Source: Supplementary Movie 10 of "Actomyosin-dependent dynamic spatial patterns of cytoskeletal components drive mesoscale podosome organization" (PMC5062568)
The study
Podosomes are small adhesive structures with an F-actin core surrounded by adaptor proteins such as vinculin and talin; dendritic cells group many of them into clusters. The authors film fluorescently tagged podosome proteins in living cells and use image correlation (time-window STICS) to measure the direction and speed of any flow.

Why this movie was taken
It examines podosome clusters over time in cells on glass-bottom dishes, with no drug mentioned. Two cells are shown one after the other, labelled Cell 1 (vinculin-mCherry) and Cell 2 (vinculin-GFP). Right: confocal vinculin fluorescence (grey), as a 10-frame moving average. Left: flow vectors, each calculated over 10 frames, drawn on the series after static signal was filtered out; arrows give direction, and size and colour give speed (blue 0.00 to red 0.50 µm/min). Frames 15 s apart, 37 °C; clock in minutes, apparently restarting for Cell 2. Scale bar 10 µm.

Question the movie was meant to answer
How do a podosome cluster and its vinculin behave over time, and what directions and speeds of vinculin flow are measured?

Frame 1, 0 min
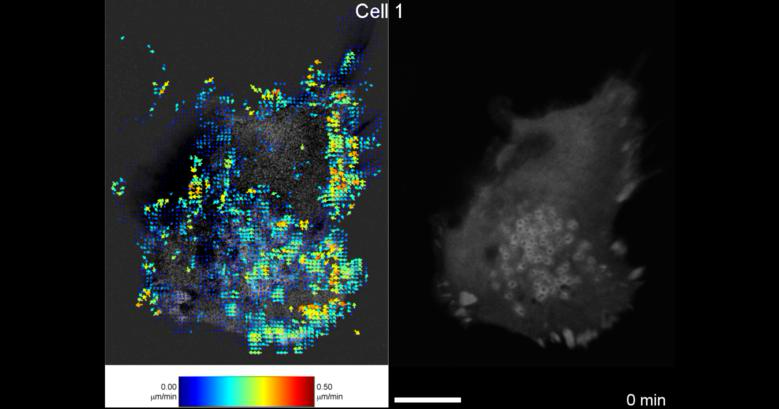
This dendritic cell is gripping the glass with two kinds of vinculin-containing adhesion. Its ventral surface carries a cluster of several dozen podosomes, roughly 13-15 µm across, in which vinculin forms small rings around dark centres. Those centres are where the unlabelled F-actin cores should sit. At the cell margin, vinculin instead fills solid, often elongated patches that resemble focal adhesions, while a diffuse haze through the rest of the cell is probably the cytosolic pool.

In podosomes generally, actin polymerisation pushes the core against the membrane while the ring, where vinculin and talin link actin to integrins, carries tension. In dendritic cells, vinculin binds ventral filaments radiating from the core, whereas myosin IIA crosslinks a separate dorsal set running between podosomes (PMC6858452). Core actin and ring vinculin also rise and fall together over minutes, and such oscillations can travel through a cluster as waves (PMC10202956). Directional vinculin flow could therefore mean pulling, or recruitment passing from podosome to podosome.

The cluster is already mature, with closely packed rings and a looser fringe toward the nearby cell edge. Vinculin flow is patchy: slow to intermediate in much of the cluster, with faster stretches, about 0.3-0.4 µm/min, on its fringe and along the cell margin. Neighbouring vectors agree locally, but no cluster-wide direction is evident. Edge movement could contribute to the marginal vectors, and the few arrows off the cell are probably noise.

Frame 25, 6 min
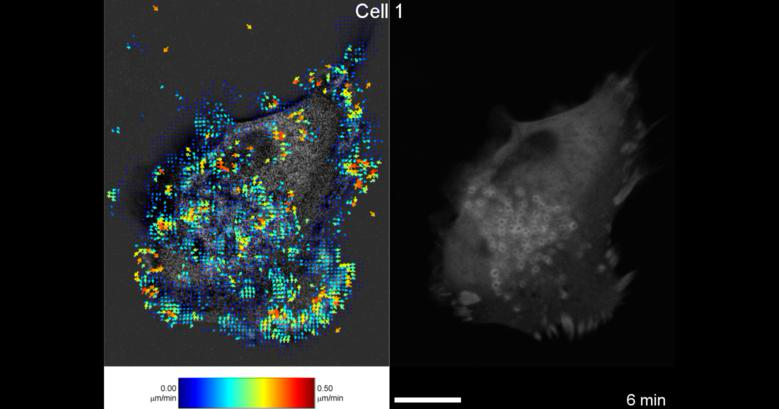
The podosome cluster is relocating across the ventral membrane toward one flank of the cell, which is itself protruding. The flank margin spreads by about 2.5-3.5 µm, and vinculin rings fill the formerly sparse zone behind it while many on the opposite fringe fade. The cluster's front advances roughly 6 µm in 6 min, about 1 µm/min, above the 0.5 µm/min top of the flow scale. Rings that can be followed for several minutes drift by only about 0.1 µm/min. Turnover, not sliding as a block, must therefore carry most of this shift, with new podosomes assembling ahead, by nucleation or by fission of existing ones, as others dissolve behind.

Vinculin flow follows this reorganisation: fast vectors (about 0.3-0.45 µm/min) gather on the advancing side, are densest at 3-4 min, then give way to mixed speeds and directions. Many appear to point toward that flank, but newly appearing rings could themselves produce some of this apparent flow.

The large adhesion patch at the near basal margin stays almost in place, so whole-cell drift cannot explain the shift. On the far side, the basal corner has begun to draw in by 1-2 µm and several adhesions slide inward with it, consistent with actomyosin pull on that edge. The cell is thus already extending one side and withdrawing the other.

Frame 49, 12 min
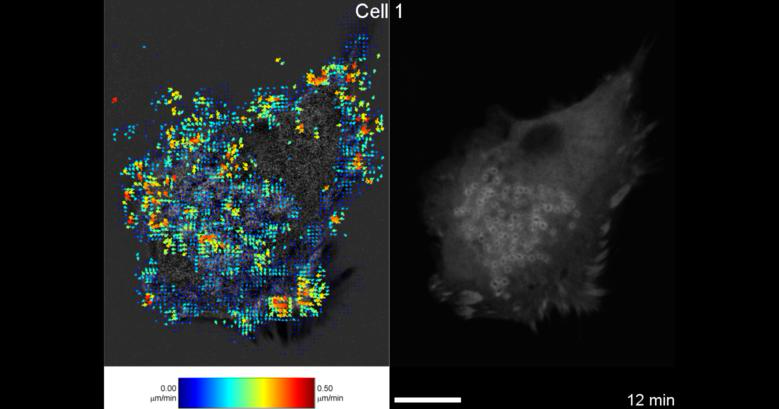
The cell keeps shifting its weight, now faster: its margin spreads beyond the podosome flank while the opposite basal corner retracts, each by about 4 µm. The cluster broadens into the newly covered area. Fresh vinculin rings appear along the flank and toward the dark oval, but many on the far side persist, so this phase is more expansion than relocation. Its front gains only about 2 µm in 6 min, slower than before, probably by continued podosome assembly behind the protruding edge.

The fastest vinculin flow, about 0.35-0.5 µm/min, sits mainly at the two moving margins. It flares on the flank from 8 min and recurs at the retracting corner, where several adhesions visibly slide inward with the edge before fading, probably under actomyosin pull. That edge draws in at about 0.6-0.8 µm/min, so edge and adhesion movement account for much of this flow. Within the cluster, flow remains mostly slow to intermediate, with small patches of agreement whose directions change. This argues for local events, either pulling between neighbouring podosomes or passing waves of vinculin recruitment, over one cluster-wide stream.

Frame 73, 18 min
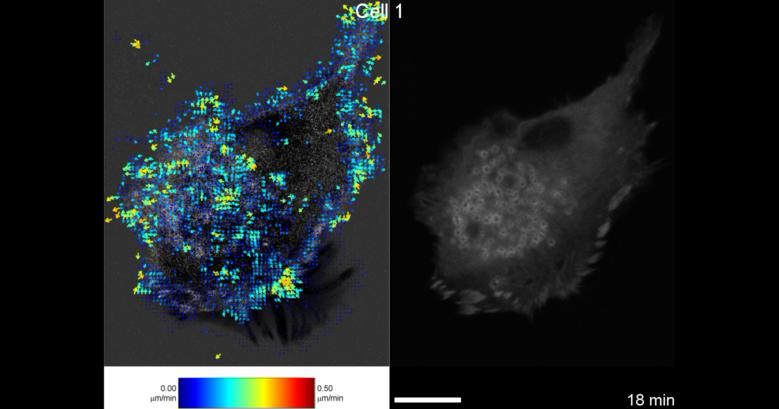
The podosome cluster is remodelling as it moves toward the dark oval. New vinculin rings appear about 3 µm closer to it, while most on the basal fringe disappear, leaving a straggler or two. Loss behind now roughly matches gain ahead, so relocation has resumed, in a new direction. Ring-free gaps also open inside the cluster from about 15 min, with podosomes lining their borders. Local dissolution or neighbours being pulled apart could each produce them.

Vinculin flow slows as the cell's shape change eases. Fast vectors flare on the spreading flank at 13 min, then subside, and that margin gains only about 2 µm. The basal corner keeps retracting, but its vectors fall from near 0.45 to about 0.3 µm/min. This parallel decline supports edge movement as a main source of the fastest flow. Inside the cluster, short-lived coherent patches of mostly 0.15-0.3 µm/min persist, consistent with local pulling or ring turnover. The cell's far corner meanwhile lengthens into a thin process.

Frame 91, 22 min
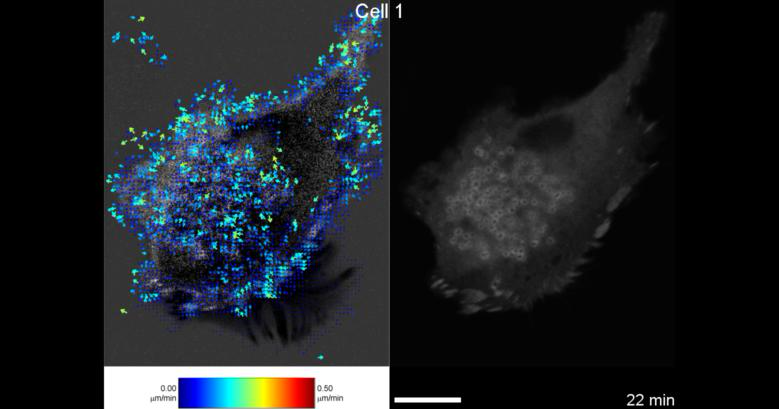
The cell is settling: its podosome cluster has largely stopped travelling and is rearranging in place while vinculin flow slows. The cluster's outline shifts by only about 1 µm, with a few rings lost near the dark oval and some appearing on the side facing the cell body. Rings also become less evenly packed, and the two gaps seen at 18 min change shape as podosomes around them are repositioned or replaced.

Flow falls almost everywhere. At the basal corner it drops from about 0.3 to 0.2 µm/min while the edge still draws in at a similar 0.2-0.3 µm/min, carrying its adhesions inward by about 1 µm. This match suggests that edge and adhesion sliding largely set the marginal flow. Elsewhere the larger adhesions hold their places, and the flank creeps outward by 0-1.5 µm. Inside the cluster, small groups of parallel vectors, mostly 0.15-0.2 µm/min, reappear at 20-21 min and break up by 22 min. Because they persist with little net relocation, cell movement alone is unlikely to explain them. Fluctuating actomyosin pull between neighbouring podosomes is plausible, but ring turnover or waves of vinculin recruitment could contribute.

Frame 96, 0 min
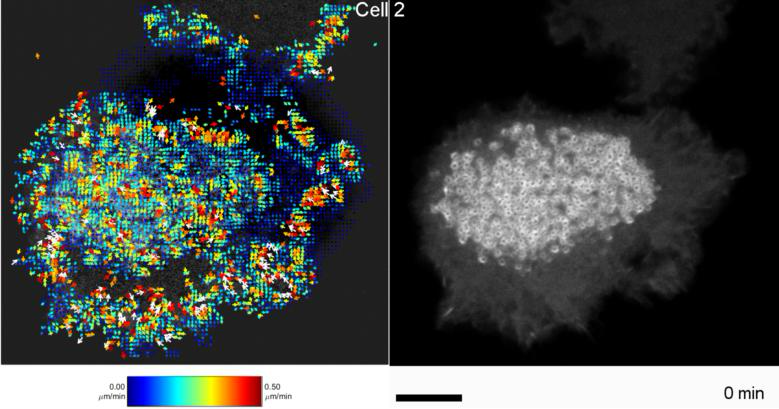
This is a second dendritic cell, so the jump from the previous frame is a difference between cells rather than a response. This cell has put most of its adhesion into podosomes. Well over a hundred vinculin rings are packed, many nearly touching, into one oval cluster about 33 by 20 µm, larger than Cell 1's, with a few looser rings on its fringe. Focal-adhesion-like patches are almost absent apart from a few small streaks near one margin, so peripheral adhesions probably bear less of the load here. A thin, spiky lamella surrounds the cluster.

Vinculin flow is faster than in Cell 1 at 22 min. Much of the cluster moves at about 0.15-0.35 µm/min, with scattered faster spots. Neighbouring vectors align in patches several podosomes wide, but directions differ between patches, again favouring local processes, such as pulling between linked podosomes or travelling vinculin recruitment, over a single stream. The fastest vectors, including white ones probably above 0.5 µm/min, gather mostly in the lamella, where edge movement likely contributes.

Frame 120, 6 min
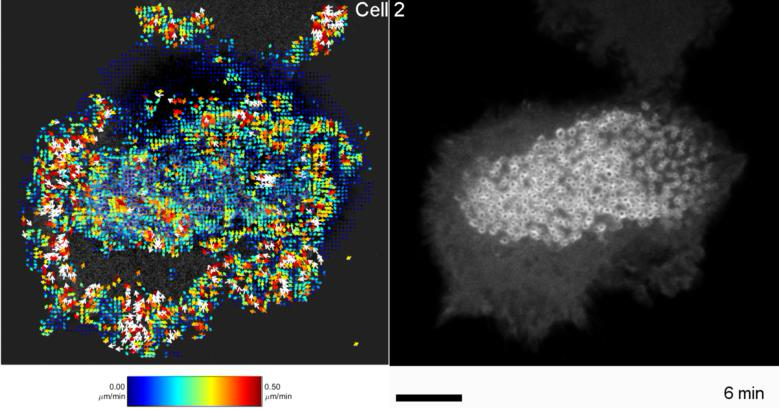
The podosome cluster is extending into the free lamella beside it, almost certainly by building new podosomes. Its front gains about 2 µm by 3 min, then roughly 6 µm more by 6 min, about 2 µm/min. That far exceeds the measured vinculin flow, and rings that can be followed for 3 min drift by only about 0.1-0.2 µm/min, so sliding cannot account for it. The new zone holds dimmer, more widely spaced vinculin structures, probably young podosomes still recruiting ring proteins. Meanwhile, the opposite end and basal fringe lose rings and draw back about 4 µm, so the cluster both elongates and relocates.

Fast vectors accompany the advancing front, peaking at about 5 min before easing, and new rings probably contribute to them. In the older cluster, flow stays mostly between 0.1 and 0.3 µm/min, dipping for a minute or two at the trailing end while its basal side remains faster.

Lamellar flow quickens at 3-5 min, with many basal vectors pointing inward at 0.5 µm/min or more, yet the cell outline there draws in by no more than about 1 µm. Edge movement therefore explains only part of it; retrograde actin flow or ruffling is plausible.

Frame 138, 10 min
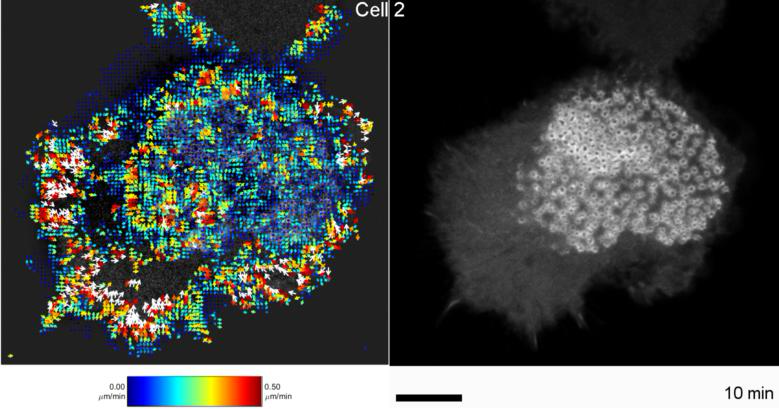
The podosome cluster is moving by dismantling its rear and building on the side where the cell is protruding. Vinculin rings at the trailing end fade steadily and leave diffuse lamella, so that edge retreats about 9 µm in 4.5 min, or 2 µm/min. That is several times the flow measured inside the cluster, so dissolution fits better than sliding. The leading front gains only about 2 µm. On the side facing the neighbouring cell, the margin advances by 4-6 µm up to that cell, and new rings follow 2-3 µm behind it, making the cluster rounder. In migrating myeloid cells, podosomes typically form behind an extending leading edge in this way while those at the back disassemble (PMC3037472).

The dim structures laid down by 6 min are now bright rings with dark centres, supporting the idea that they were young podosomes still recruiting vinculin. As they mature, flow there falls to mostly 0.05-0.2 µm/min. Faster patches, about 0.3-0.45 µm/min, follow the receding rear, where disappearing rings could create apparent motion alongside local pulling.

The abandoned lamella stays spread with fast marginal flow, its edge drawing in by only 1-2 µm, so the rear of the cluster leaves well before the cell's own rear retracts. Rings remain tightly packed in one patch and looser elsewhere, perhaps reflecting uneven coupling.

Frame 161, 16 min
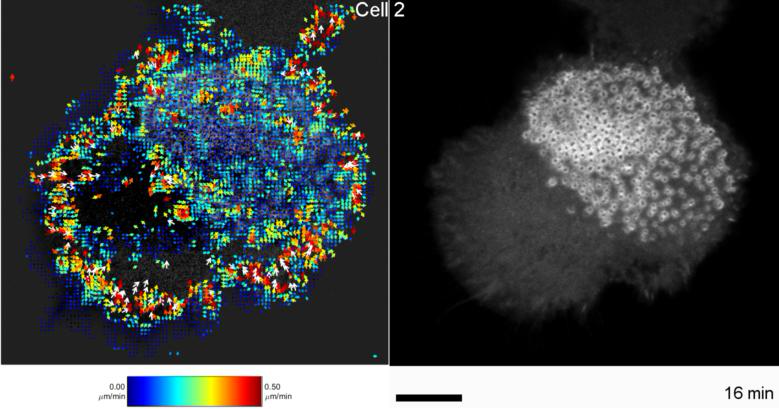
The cluster swings further toward the neighbouring cell, trimming its rear and building behind the advancing margin. Vinculin rings facing the open lamella vanish progressively, drawing that border back about 7 µm in 6 min and leaving a few stragglers. On the other side, the cell edge protrudes another 3-5 µm into the space beside and beneath or over its neighbour, and new rings extend the cluster by about 3 µm behind it. Rear retreat, at about 1.2 µm/min, still outpaces most measured flow, so turnover probably dominates.

The tightly packed patch enlarges, and flow there is mostly 0.05-0.2 µm/min. Looser podosomes carry faster, locally aligned patches until about 14 min, then slow to a similar speed by 16 min even though their spacing stays open. Crowding is therefore not a sufficient explanation for slow flow. Faster vectors stay at the shrinking rear, including around an isolated ring at 16 min, where fading could mimic flow.

The vacated inner lamella loses most of its detectable flow. Along its basal and outer margins, fast vectors largely point inward while spikes shorten and the edge draws in by about 2 µm. Edge retraction at roughly 0.3 µm/min can account for part of this flow; retrograde actin flow probably adds to it.

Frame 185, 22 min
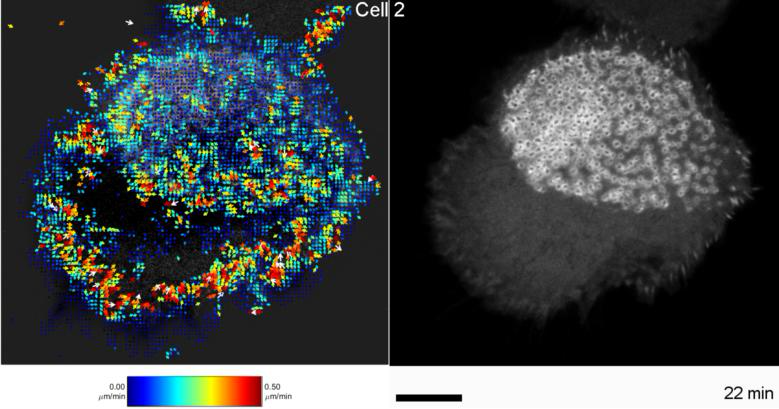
The podosome cluster keeps moving with the protruding side of the cell, and assembly there now slightly outpaces loss behind. Its basal border loses about 4-5 µm of vinculin rings in 6 min, roughly 0.8 µm/min and slower than before. New rings add about 3 µm on the neighbour-facing side and 4-5 µm on the flank beside the open lamella, in each case behind a margin that advances by a similar distance. The cluster's area grows by almost a tenth.

Vinculin flow of about 0.25-0.4 µm/min follows the expanding flank from 18 min. By 22 min it also fills the basal half, where rings line up in chains around gaps, consistent with pulling between neighbours as well as turnover. The neighbour-facing part stays near 0.05-0.2 µm/min although many of its rings have spread out, again arguing against crowding as the only brake.

Short radial vinculin streaks multiply at the margins beyond the cluster, most clearly along the protruding side, so small focal-adhesion-like contacts probably form there. Along the abandoned lamella, the outline is now nearly fixed, yet fast inward flow persists, easing by 22 min, and faint vinculin texture can be seen drifting inward; this favours retrograde actin flow.

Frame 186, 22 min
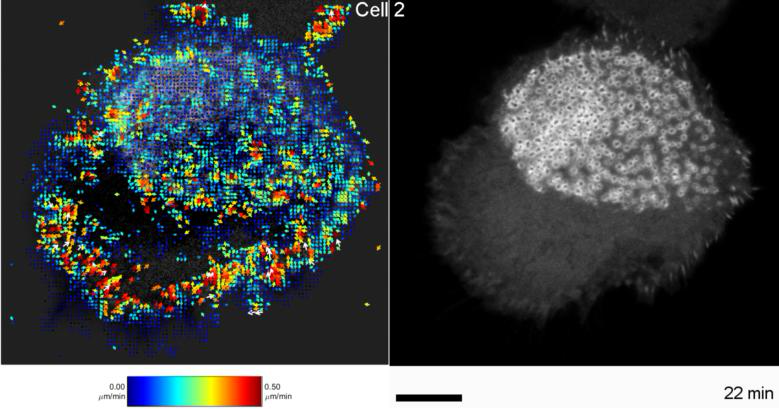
The podosome cluster does not visibly change in the 15 s since the previous note. The same vinculin rings, chains and gaps hold their places, and the cell outline is fixed. At 0.1-0.3 µm/min, vinculin would move less than a tenth of a micrometre here, so this stillness does not rule out flow. Successive vectors also share nine-tenths of their 10-frame window, so their similarity is not independent evidence of persistence.

Flow stays patchy in the looser basal half, slow in the neighbour-facing part and fastest along the abandoned lamella. Many vectors there still point inward at about 0.35-0.5 µm/min. With the edge stationary, retrograde actin flow remains the likeliest cause.

Across both cells, cluster borders often moved faster than vinculin flow inside, and rings that could be followed for several minutes drifted by only about 0.1 µm/min. Turnover therefore relocates the cluster, chiefly toward margins that are protruding. Fluctuating pull between neighbours or waves of vinculin recruitment may produce the local, changing flow. Without labelled actin or myosin, or a perturbation, this movie cannot separate the two.

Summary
These dendritic cells grip glass through podosome clusters that relocate by continual rebuilding, mostly toward the side where the cell is protruding. Vinculin rings mark each podosome's adhesive collar; other work shows that vinculin binds ventral actin filaments radiating from the core, while myosin IIA crosslinks dorsal filaments between podosomes (PMC6858452). In Cell 1, the cluster moved toward a spreading flank by 6 min and broadened there by 12 min, while the opposite basal corner retracted and its adhesions slid inward. By 18 min the cluster had shifted toward the dark oval, opening internal gaps, and by 22 min travel had nearly stopped and flow had slowed. Cell 2 began with a larger, denser cluster. New, dim podosomes extended it by about 6 µm between 3 and 6 min and had brightened into clear rings by 10 min as the rear disappeared. The cell's margin then pushed toward its neighbour, with new rings following 2-3 µm behind until 22 min, leaving spread lamella at the rear. Throughout, local patches of vinculin flow formed and changed direction. Turnover moved the clusters; local pulling or waves of vinculin recruitment may drive the patches.

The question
The movie answers this partly. Both clusters reorganise and relocate clearly (Cell 1, 0 versus 18 min; Cell 2, 0 versus 16 and 22 min). Vinculin flow inside them is mostly 0.05-0.35 µm/min, with faster spots. Neighbouring vectors agree over a few podosomes, but directions differ between patches and change with time; I saw no lasting cluster-wide stream, and rings followed for 3 min share almost no common drift. The fastest flow, 0.35 to above 0.5 µm/min, lies mainly at cell margins and changing cluster borders. Appearing or fading rings and edge movement can mimic flow. Arrows also need not follow the same molecules: in a companion movie, photoswitched vinculin spreads through a cluster within seconds. Two cells without perturbation cannot establish typical speeds or the cause.

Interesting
First, Cell 2's cluster borders advance or retreat at up to about 2 µm/min, while rings that can be followed drift by only about 0.1 µm/min. Its margin gains about 12 µm toward the neighbour in 22 min, with podosomes built just behind. Assembly behind a leading edge and dissolution at the back are described in migrating myeloid cells (PMC3037472). I am confident about turnover; tracking individual cores with labelled actin would test it.

Second, Cell 2's abandoned lamella keeps fast, largely inward vinculin flow, even once its outline is nearly fixed (16-22 min). Vinculin may be riding retrograde actin flow; I am moderately confident, since ruffling and earlier edge retraction could contribute. Imaging actin with vinculin, then inhibiting Arp2/3 or myosin II, would test this.

Third, the patches may be waves. In dendritic cells, core actin and ring vinculin oscillate together over minutes, and actin flow slows when myosin or actin polymerisation is inhibited (PMC10202956). Whether vinculin flow here reflects travelling recruitment or mechanical pulling is open. Following each ring's intensity without the moving average, with labelled actin and with blebbistatin, could separate them.

